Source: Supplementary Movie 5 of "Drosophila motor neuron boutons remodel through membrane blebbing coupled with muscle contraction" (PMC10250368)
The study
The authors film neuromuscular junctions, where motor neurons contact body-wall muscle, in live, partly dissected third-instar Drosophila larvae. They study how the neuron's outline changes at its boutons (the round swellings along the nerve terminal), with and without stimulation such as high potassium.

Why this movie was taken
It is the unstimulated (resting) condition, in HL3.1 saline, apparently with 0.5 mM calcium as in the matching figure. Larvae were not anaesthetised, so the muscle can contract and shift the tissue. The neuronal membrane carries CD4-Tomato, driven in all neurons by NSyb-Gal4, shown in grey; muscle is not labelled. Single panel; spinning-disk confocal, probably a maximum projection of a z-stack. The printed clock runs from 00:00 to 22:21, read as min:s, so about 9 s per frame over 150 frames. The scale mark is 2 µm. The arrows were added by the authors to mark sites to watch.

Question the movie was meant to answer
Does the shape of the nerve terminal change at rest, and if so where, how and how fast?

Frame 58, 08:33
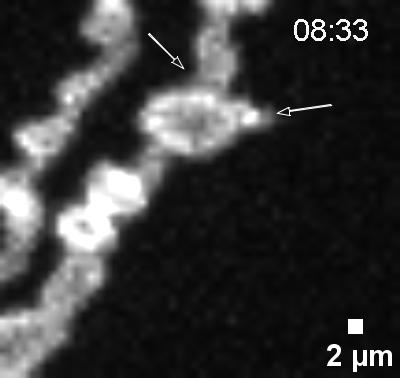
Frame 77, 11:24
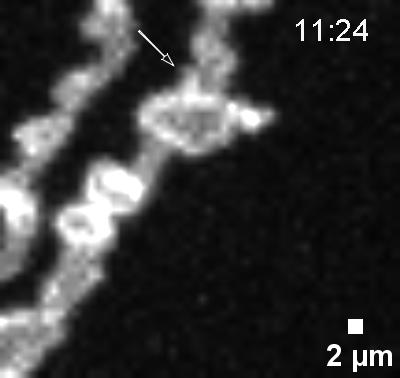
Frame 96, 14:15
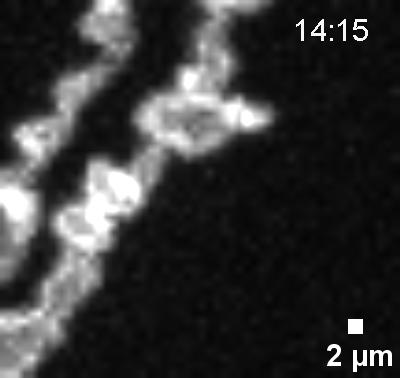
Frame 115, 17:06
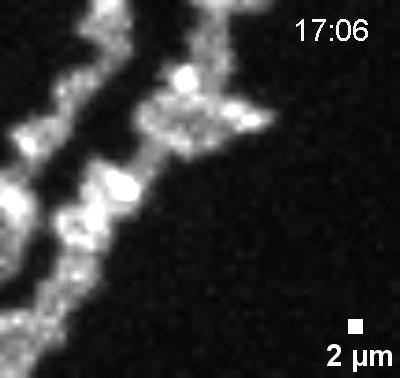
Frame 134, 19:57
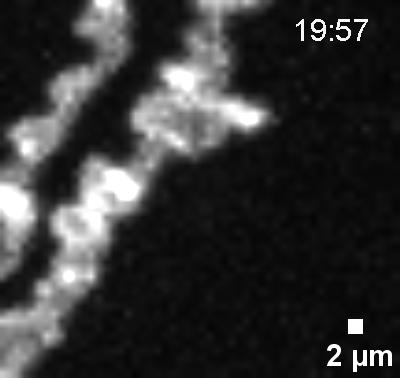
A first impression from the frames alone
One outgrowth passes through a broad shoulder, a thin spike and a widening knob. Frames: a low shoulder at 09:27-10:12 narrows into a finger by 10:48 and a tapered spike at 11:24. It then becomes a compact bright spot by about 12:45-14:15 and a wider rounded knob at 15:18-17:06. Known: a simple bleb starts rounded without actin, while filopodia are slender and actin-driven. Inference: this order fits neither alone. It could be an actin-led spike later inflated by pressure, a bleb deformed against the axon and muscle, or a spike curling toward the optical axis.

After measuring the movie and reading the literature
Bouton outgrowth: slow ridge, then sideways bulge
In one unstimulated fly larva, one small outgrowth on a nerve swelling rose slowly against its axon, held a bright membrane spot, paused, then bulged sideways within about a minute; no free thin spike could be shown.

Motor nerve terminals in fly larvae add small boutons, which the source paper explains as pressure-driven blebs. The first reader proposed that one outgrowth at rest passes from broad shoulder to thin spike to knob, fitting neither a bleb nor a filopodium. This is one outgrowth in one larva, with no actin, volume or depth data, so mechanism cannot be tested here.

The outgrowth is real. Its brightness leaves baseline at about frame 57 (08:24) and triples, while the axon beside it does not brighten. Shoulder, narrow bright ridge, spot and knob can each be seen near the stated frames.

The narrowing is not supported. The outer edge shows only 1-3 px reversals, and area rises steadily. The 'spike' is a bright core under two resolution lengths wide within a wedge against the axon, which hides its far side.

Instead the pixels show growth in two steps: about 21 px in five minutes, a pause of about 1.5 min, then 10 px sideways in 72 s. The step appears at thresholds 40 to 120, and a simple blur model does not reproduce it by brightening alone. The knob core is clipped, so its interior is unreadable.

A bright spot precedes this step, but that is not a rule. Of three bright spots in this movie, one was followed by a sideways step; the right site gained 8% in area and the lower-left spot none. Movies 1 and 2, after high potassium, do show a bright spot before signal appears beyond it, although in Movie 2 the bulge first appears while focus is lost. The three resting movies opened show no such order in the frames viewed.

The paper pictures this bouton in Fig. 1d, including a hook and later a bright spot in a dim bulge. It mentions such puncta, and Fig. 2e shows stepwise expansion. Supplementary Fig. 8 adds another resting bouton without a spike. PMC6709223 already describes filopodia followed by boutons under high potassium.

The second marked site is a useful lead: a thin bent process that fills with a bright lump, uneasy beside the authors' statement that filopodia-like structures never converted, but of unknown identity.

Overall: outgrowth confirmed, spike stage not, two-step growth a single case of a largely described process.

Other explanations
1. Actin-led filopodium that later inflates (about 15%). For: finger-like core at f74-80; PMC6709223 reports filopodia then boutons; the right site begins as a thin bent process. Against: no thinning of outline, core near resolution. The deciding test, actin in this event, cannot be run.
2. Fold or bend in depth (about 17%). For: projection only; hook at f75 and in Fig. 1d; spot brightens as ridge shortens. Against: a fold of the ridge alone does not easily explain new area outside the old edge at f99-117. Needs z-stacks, not available.
3. Membrane or Tomato accumulation without real outgrowth (about 5%). For: a reviewer noted that Tomato tags tend to aggregate; 2 of 3 spots here brighten with little or no area gain. Against: at this site area rises 349 to 1001 px.
4. Drift, focus, glare or splice (about 3%). Against: checks.

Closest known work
Nearest opened: PMC10250368 (source) has the same bouton in Fig. 1d, the base punctum and stepwise growth in Fig. 2e. Left as new: only the measured pause and sideways step in one resting outgrowth.
PMC6709223 (passages read; figure not seen): in 90 mM K+, filopodia at 1-5 min then a bouton at 7-10 min, plus a separate budding route. Same: thin process then bouton at this junction. Differs: stimulated. A true spike-to-knob order would therefore not be new in kind.
Piccioli & Littleton 2014: searched, not returned, not read.
PMC6391022, PMC9337749: abstract openings only, bleb inflation in migrating cells.

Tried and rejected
Free spike: no sustained narrowing at six heights and four thresholds. Glare of a brightening spot as the step: rejected by five thresholds and a simple blur model, which used one assumed blur. Drift or splice: rejected. Bright spot as predictor of a bulge: came out against, 1 of 3. Printed scale: conflicts with Fig. 1d, not used. Actin lead: no comparable event in Movies 9-11 frames viewed. Right-hand site as proof of a filopodium: rejected, bent, dim, unlabelled for actin.

